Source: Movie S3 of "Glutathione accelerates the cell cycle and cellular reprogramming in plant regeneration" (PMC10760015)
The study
The authors injure Arabidopsis root tips by cutting or two-photon laser ablation, and use live imaging and single-cell RNA-seq to study cell-cycle phases and cell-fate change during regeneration.

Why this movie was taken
It follows living 7-day-old roots after a transverse ablation just shootward of the quiescent centre (QC). All carry PlaCCI nuclear reporters: CDT1a-CFP (cyan, G1), HTR13-mCherry (red, S and early G2) and CYCB1;1-YFP (yellow, late G2 to M). Each line also carries a fate reporter: pWIP4:GFP (QC and columella), PET111:YFP (mature columella) or pWOX5:YFP (QC). Panels a-c show CFP alone and the merge; which YFP fate reporter each has is not labelled. Panel d shows pWIP4:GFP (grey), CFP and the merge. Light sheet, 40X, a stack every 10 min. Clocks give time after ablation, apparently h:min:s although the legend says days:h:min. Starts: a and d 3 h, b 1 h, c 1.5 h; c ends at 25 h 20 min, d reads 14 h 50 min, and a and b are black by the last frame. No scale bar.

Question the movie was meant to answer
How do cell-cycle phase markers and fate reporters behave over time near the ablation, and where?

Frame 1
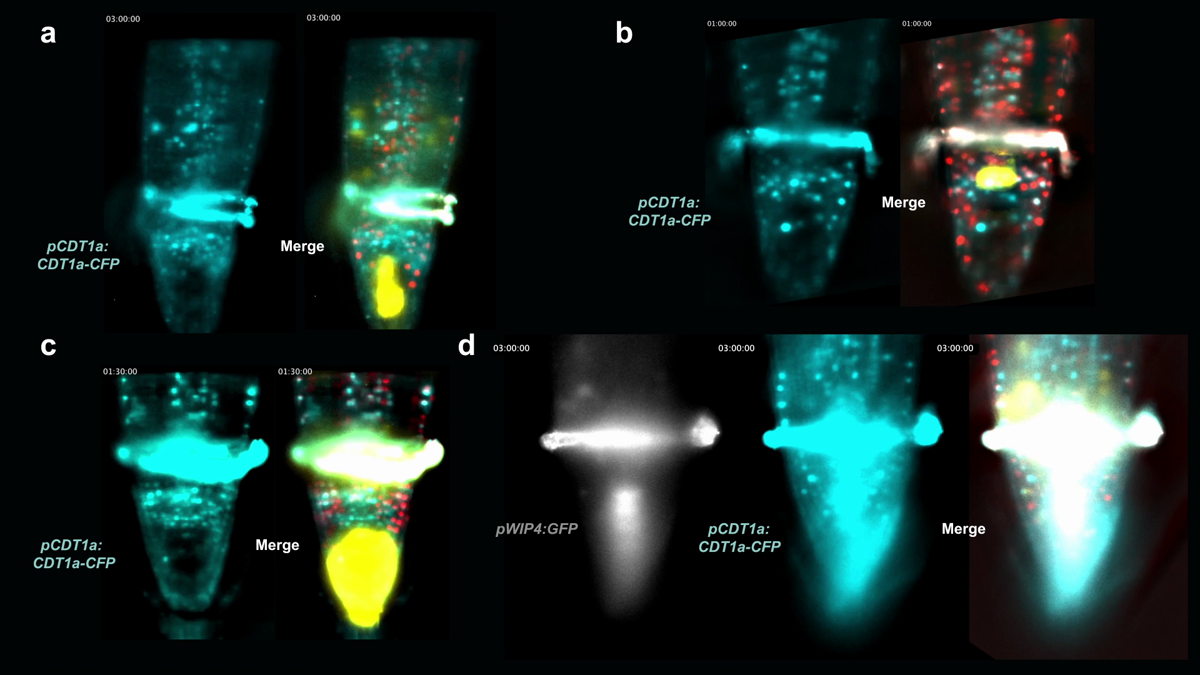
The Arabidopsis root tip grows from a stem cell niche. The quiescent centre (QC) keeps the surrounding initials undifferentiated, shootward cells proliferate into the root's tissue files, and rootward cells mature into gravity-sensing columella. Laser ablation just shootward of the QC has cut this niche off from the meristem, and the movie asks whether nearby cells shift cell-cycle phase as they rebuild a tip. CDT1a, a replication-licensing factor, is destroyed at S-phase entry and so marks G1, while HTR13, an H3.1 histone, loads during S and persists into early G2.

At 1 to 3 h the wound is a saturated band of damaged tissue, fluorescing in every channel, so no phase can be read there. Cells on both sides are in mixed phases, with CDT1a and HTR13 nuclei interspersed, as expected of an asynchronous meristem. CDT1a nuclei crowd just rootward of the wound in a and c.

The old distal identities persist below the cut. The compact YFP domain in b probably reports pWOX5 in the QC, and the more distal domains in a and c suggest PET111 in mature columella. In d, pWIP4 still marks QC and columella; its GFP probably bleeds into the CFP view, so that glowing cone is not evidence of G1.

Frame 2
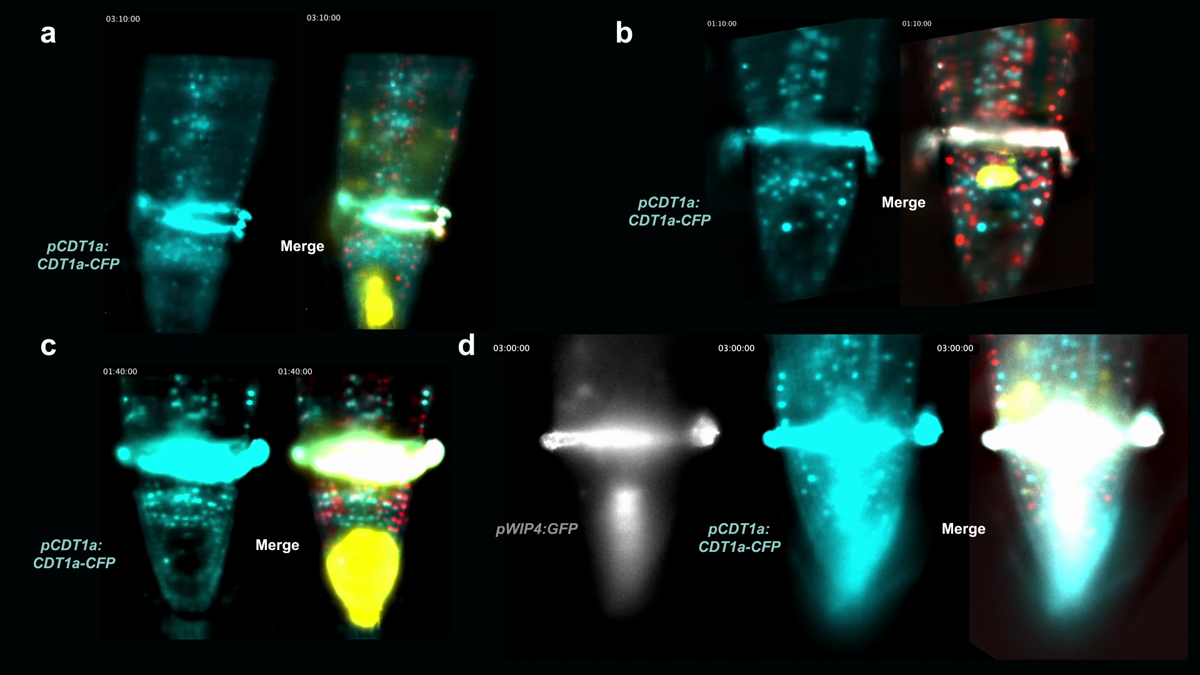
The cells around the cut hold their phase over these ten minutes. In b and c nearly the same CDT1a (G1) and HTR13 (S to early G2) nuclei can be matched between time points, still intermixed on both sides of the wound. This is expected, because meristem cells in intact Arabidopsis roots take many hours to cycle, so the population's phase mix should shift over hours. A single nucleus can lose CDT1a quickly at S-phase entry, but no such loss stands out here.

In a, several bright CDT1a nuclei shootward of the wound dim or disappear. The whole root, wound included, shifts and blurs at the same time, so a changed optical section explains this better than a coordinated exit from G1. The G1-rich zone just rootward of the wound persists there.

The YFP fate domains in a to c stay in place, so distal identities show no loss or new appearance shootward yet. Panel d has not advanced.

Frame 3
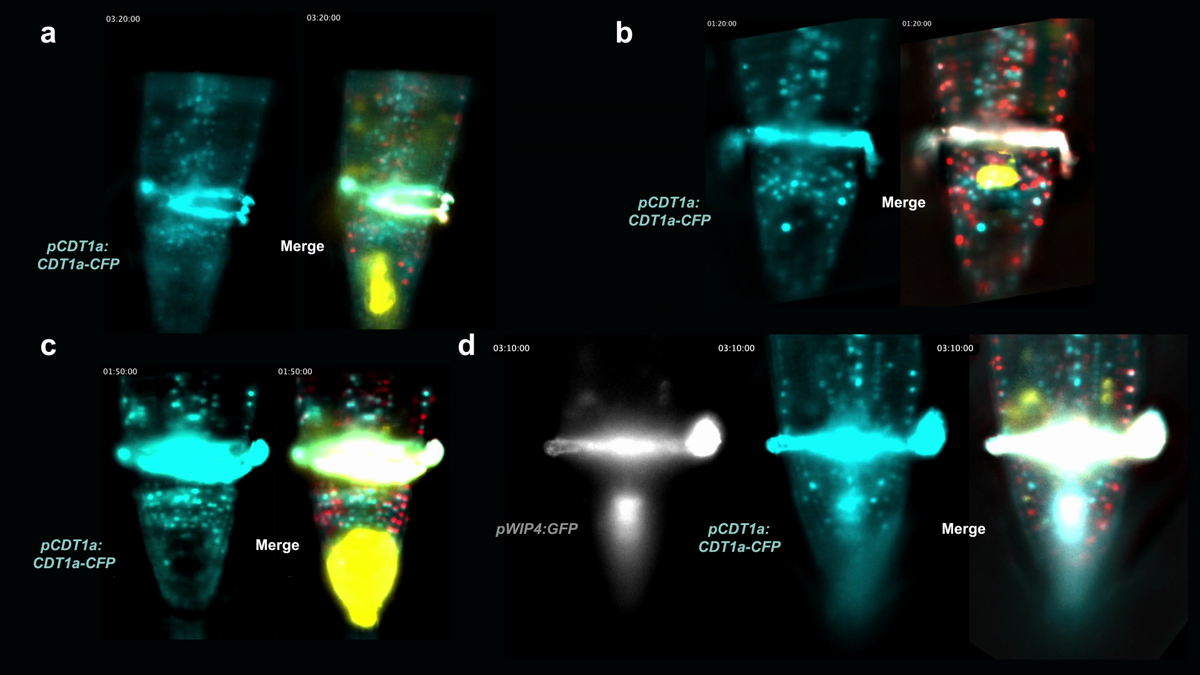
The cells flanking the cut in d can now be read individually, and they too are in mixed phases. CDT1a (G1) nuclei line up in files shootward of the wound, while CDT1a and HTR13 nuclei intermingle in the tissue flanking the pWIP4 domain. The broad glow over the tip collapsed within ten minutes and the section changed, so these nuclei were probably unmasked rather than newly in G1 or S. What remains in the CFP view is a compact patch matching the brightest pWIP4 cells, near the QC, which supports bleed-through, although a few G1 nuclei could hide there. pWIP4 stays rootward of the cut. Diffuse yellow patches shootward, faintly echoed in the GFP view, could be CYCB1;1 in late G2 to M cells or wound autofluorescence.

In b and c, nuclei and fate domains hold steady. In a, CDT1a nuclei look dimmer on both sides of the wound, including the G1-rich zone, but the root shifted again, so a G1 exit cannot be inferred.

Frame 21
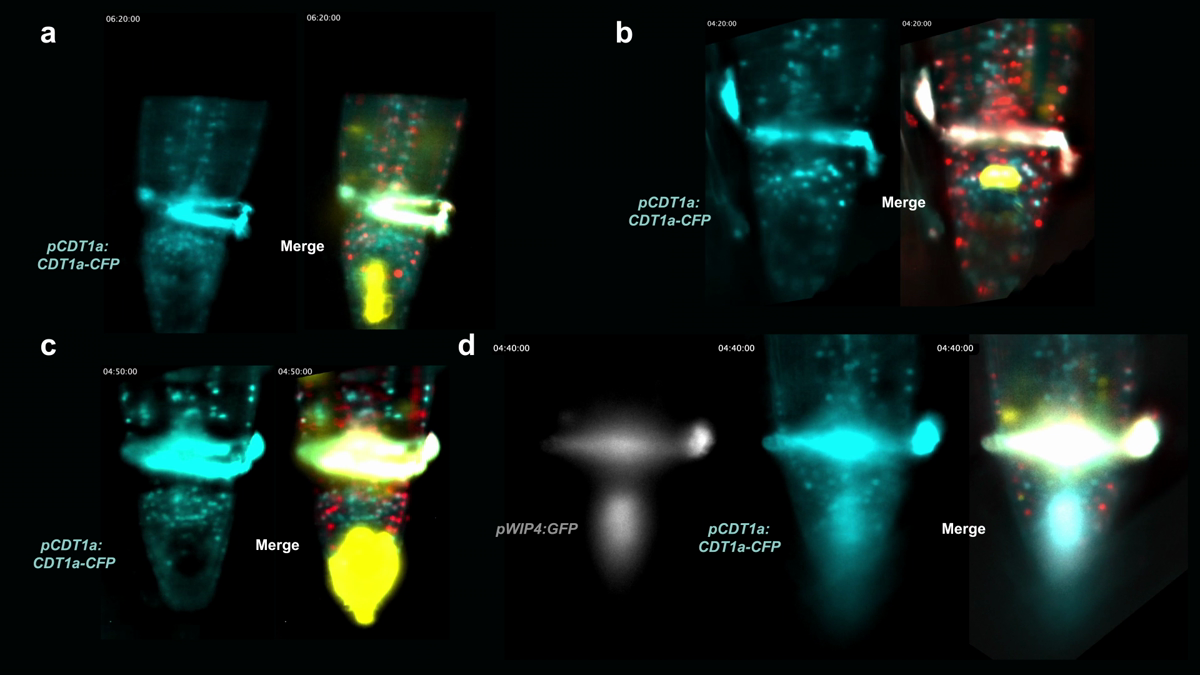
The meristem beside the wound is probably still cycling out of step, with cells drifting between phases rather than switching together. In b, CDT1a nuclei shootward of the cut first stand out more, brightest between about 2 h 20 min and 3 h 40 min, then lose about half their contrast by 4 h 20 min. HTR13 nuclei there hold at about 55, and CDT1a rootward does not dim with them. A local exit from G1 would fit, but nearly all the shootward CDT1a nuclei can still be found and the section shifts at the same time, so S-phase entry is only a possibility. Rootward, one bright CDT1a nucleus well below the putative QC is lost between 1 h 20 min and 1 h 40 min, fast enough for CDT1a destruction at S-phase entry, while G1 nuclei still flank the QC.

In a and c, a G1-rich zone persists just rootward of the wound, thinner in c, with HTR13 cells along its flanks. The zone in a sharpened again soon after its earlier dimming, confirming a focus effect rather than G1 exit.

The YFP domains and pWIP4 stay distal, and no new QC or columella identity can yet be called shootward. Panel d, only 90 minutes on, is too blurred for its fainter nuclei to mean a phase change.

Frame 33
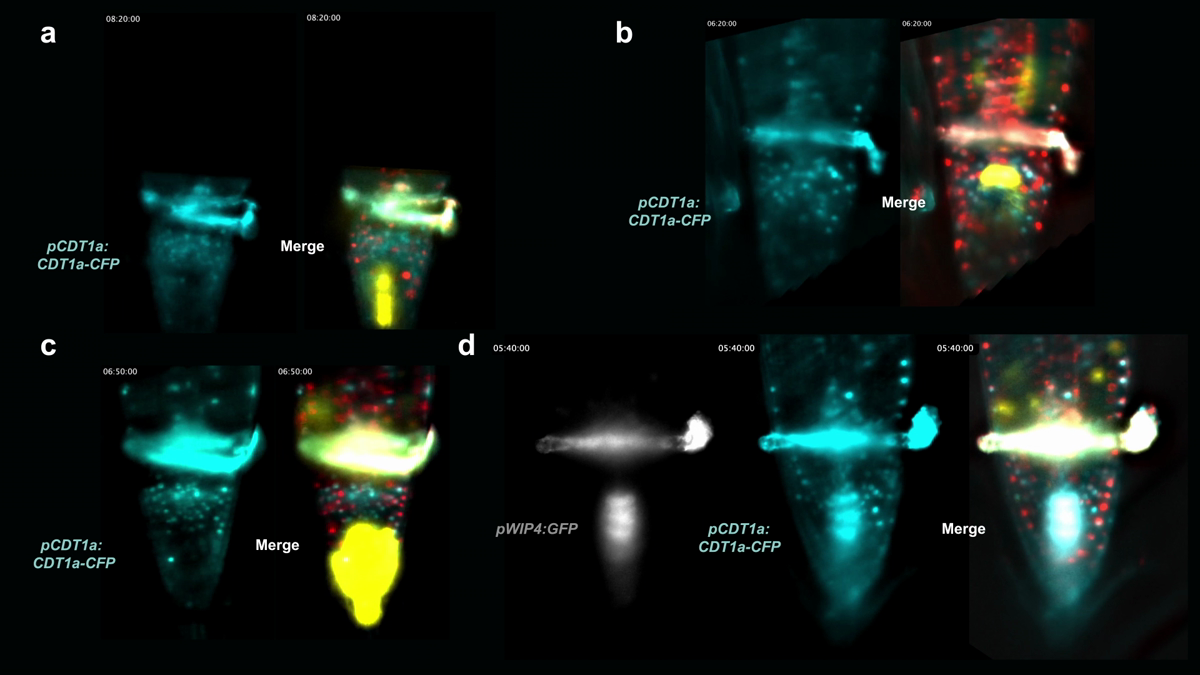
Cells shootward of the cut in b begin to show what is probably a new identity. A YFP strand becomes clear along an inner file on one flank of the stele from about 5 h, strengthens by 6 h, and is joined by a weaker partner on the opposite flank at about 6 h. At this stage pWOX5 or a run of CYCB1;1 cells could explain it.

CDT1a shootward of the cut in b falls at the same time, from about 33 detectable nuclei at 4 h 20 min to about 21, with the bright ones dropping from 23 to 8. HTR13 nuclei hold at about 55 to 65 and so come to dominate the files above the wound. Rootward CDT1a falls much less, from about 58 to 51, which favours a local loss of G1 cells, although HTR13 does not rise to prove S-phase entry. In c, bright CDT1a nuclei above the cut also thin out, though focus changes contribute. G1 nuclei still surround the putative QC in b and form a band beneath the wound in a and c, mixed with HTR13 cells.

In d, compact YFP cells shootward of the wound sharpen and then mostly fade within an hour. That favours CYCB1;1 over wound autofluorescence, and the fading could be its destruction at mitotic exit or a focus shift. pWIP4 resolves into stacked QC and columella tiers, with no shootward domain. The narrower YFP domain in a is probably a changed optical section.

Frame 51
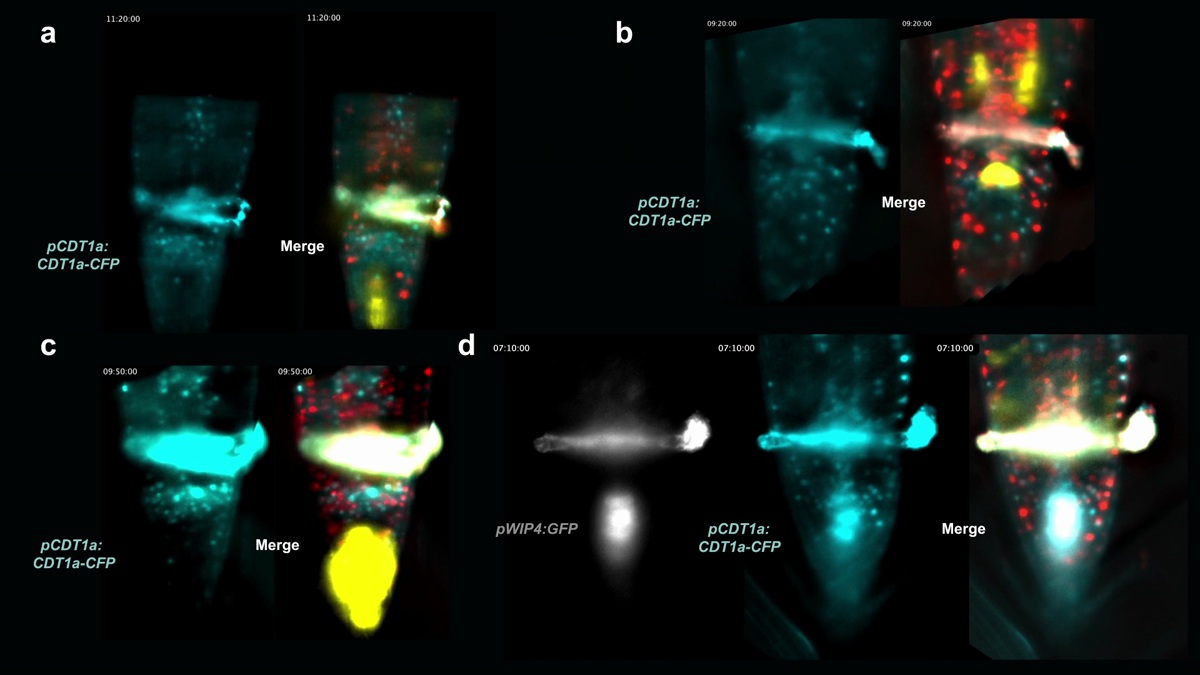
Cells shootward of the cut in b appear to be gaining a new identity. The two YFP strands in inner files flanking the centre more than double in strength over about three hours. CYCB1;1 should come and go cell by cell, so paired, persistent strands favour the fate reporter, probably pWOX5. In other work, auxin accumulates around dying stele cells (PMC8513250), and WOX5 expression can move into vascular cells before a QC is re-specified (PMC8513229). Auxin build-up above the wound is therefore a plausible cause, but nothing here reports it. The old putative QC keeps its signal as a flatter domain, so the new expression coexists with it.

HTR13 nuclei stay prominent around these strands while CDT1a falls to about a dozen faint nuclei, suggesting that the fate change begins among cells that have mostly left G1. Rootward in b, CDT1a nuclei stay about as numerous, near 50, and a G1-rich band remains beneath the wound in a and c. CDT1a nuclei seem to return shootward in c at 9 h 50 min, but this happens in one ten-minute step in which the wound also brightens and the distal tip is cut off, so the section has changed.

The distal YFP in a fades, from either lost columella expression or drift. In d, a faint GFP haze begins to rise in the central tissue above the wound while the wound's own glow does not; it could be early pWIP4 expression but is still weak.

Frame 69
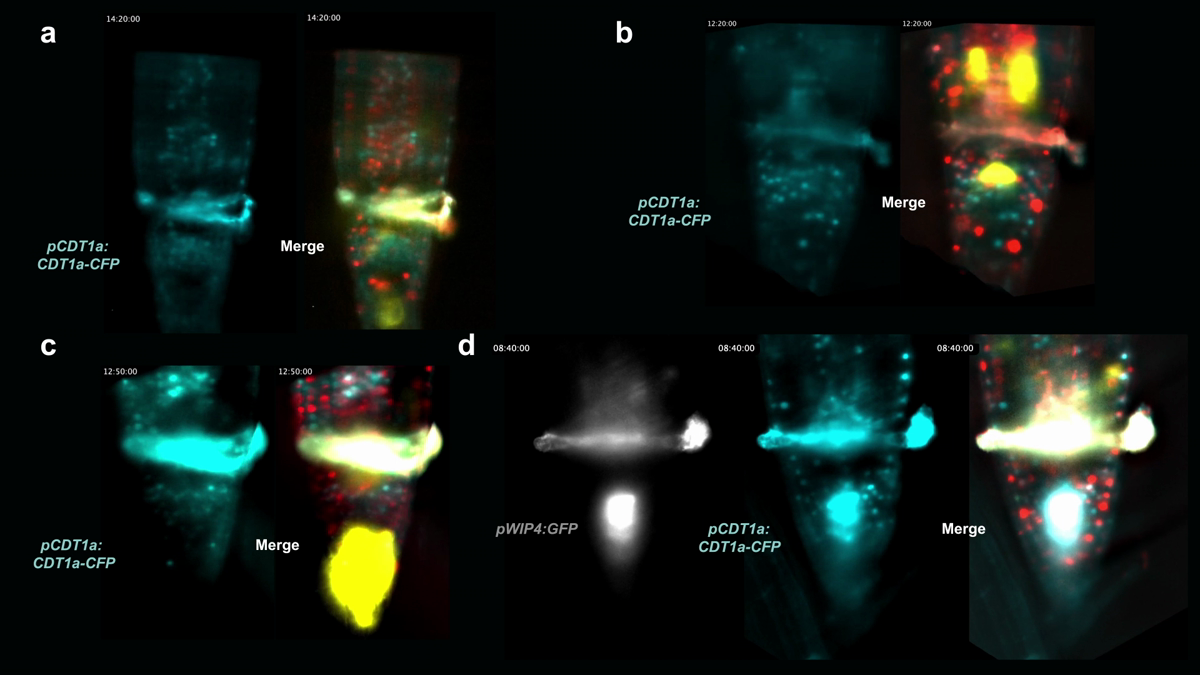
Cells shootward of the cut in b are consolidating their new identity: over three hours the paired strands, probably pWOX5, brighten and spread by half or more into two compact domains. That persistence further weakens a CYCB1;1 reading, while the old QC domain remains. HTR13 nuclei around the strands stay about as numerous, though hazier as focus softens, so whether individual cells hold one phase while changing fate is unresolved. CDT1a stays sparse there, but G1 nuclei still flank the old QC.

In d, new pWIP4 expression is probably starting shootward of the wound. The GFP signal in the central tissue above the cut doubles between 7 h 10 min and 8 h 40 min while the wound's glow holds steady and the tissue beside it stays dark, so scattered wound light does not explain it. Its echo in the CFP view does not argue against pWIP4, because the old pWIP4 domain bleeds into that view too.

The G1-rich band rootward of the wound in c is not stable: its bright CDT1a nuclei dwindle. HTR13 also dims and blurs there, so this may be drift rather than S-phase entry. Shootward, a cluster of bright G1 nuclei persists.

In a, distal YFP recedes as HTR13 nuclei appear just shootward of it, perhaps S-phase entry near the columella or a changed section.

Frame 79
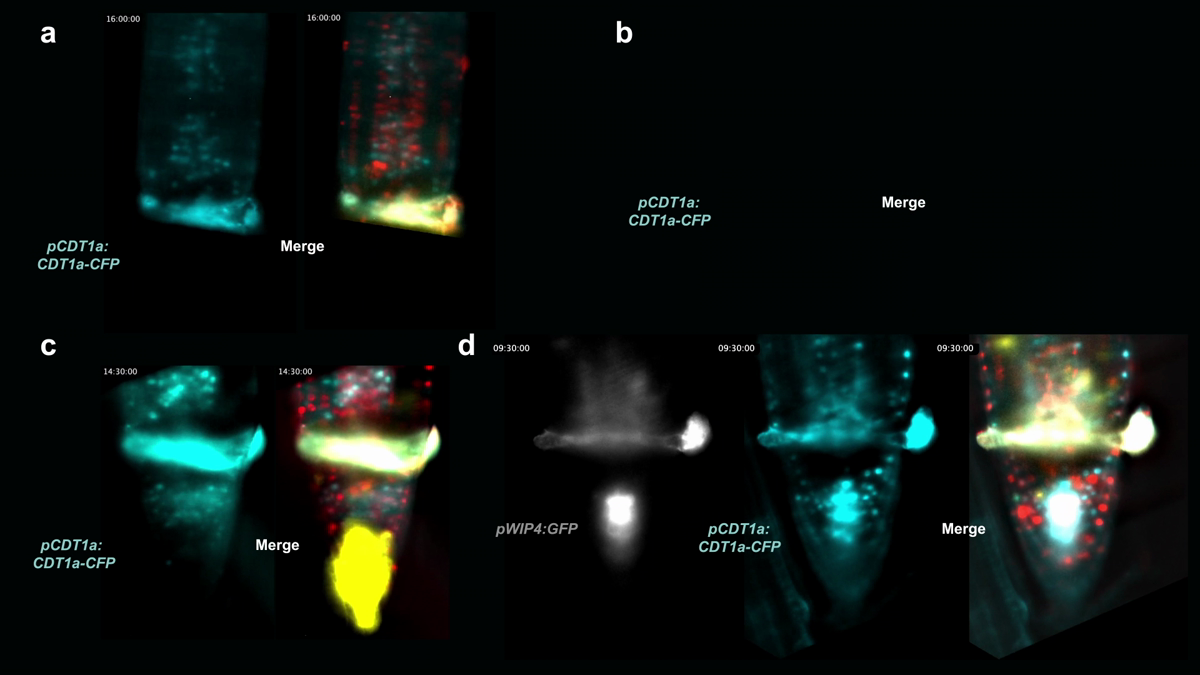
In d, the new pWIP4 signal shootward of the wound holds its strength while the wound's own glow falls by about half, so the two are separate and the tissue above the cut is probably activating this QC and columella reporter. The old pWIP4 domain tightens as focus improves. Discrete CDT1a nuclei then resolve around and just shootward of its brightest cells, flanked by HTR13 nuclei. They emerge within about ten minutes, so they were probably unmasked rather than newly in G1, confirming that bleed-through had hidden some.

In c, the rootward G1 band becomes visible again, so its earlier dwindling was largely drift, and the shootward G1 cluster persists.

In b, one distal cell brightens in CDT1a over about an hour to 13 h 10 min and stays bright, but it flickered at nearly this level before 12 h, so focus could account for part of the rise. CDT1a nuclei near the old QC fade while HTR13 holds. The paired, probably pWOX5, domains persist and broaden, perhaps partly through blur, beside the old QC until imaging ends at 13 h 50 min.

In a, CDT1a and HTR13 nuclei mix shootward, and the rootward tissue is only clipped from the last stack.

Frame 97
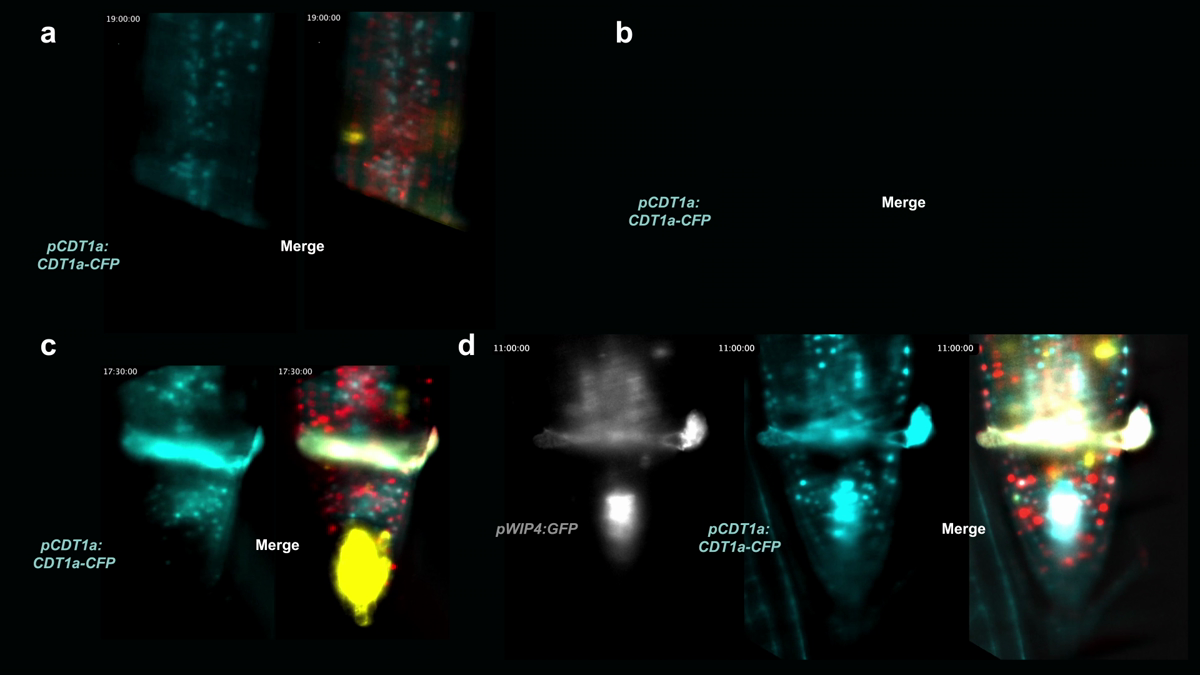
A second pWIP4 domain is forming shootward of the wound in d. GFP there rises by about half between 9 h 30 min and 11 h while the wound stays dim, and it now has its own structure: two brighter columns flank the centre, with cell tiers between them. This resembles the paired strands seen in b. Compact YFP cells give only spot-like echoes in the GFP view, so CYCB1;1 cannot explain a signal spread through the central tissue, although slowly accumulating wound autofluorescence is not fully excluded. The old pWIP4 domain persists below the cut.

Some cells on both sides of the wound are probably reaching late G2 or mitosis while G1 cells remain nearby. In d, compact YFP cells come and go shootward, and by 11 h others appear just rootward of the cut; their scattered positions and short lifetimes fit CYCB1;1. In a, one flank cell below the wound brightens over about an hour, and another appears shootward from about 18 h 50 min.

In c, HTR13 nuclei look more prominent shootward as the G1 cluster dims, but CDT1a nuclei fall only slightly in number and part of the dimming is abrupt, so S-phase entry is not established. A YFP patch nearby late on could be CYCB1;1 or early fate-reporter expression. Rootward, G1 nuclei sharpen among HTR13 nuclei, and the distal YFP domain shrinks by about a quarter. In a, stacks alternate between fuller and clipped views, and weak distal YFP persists.

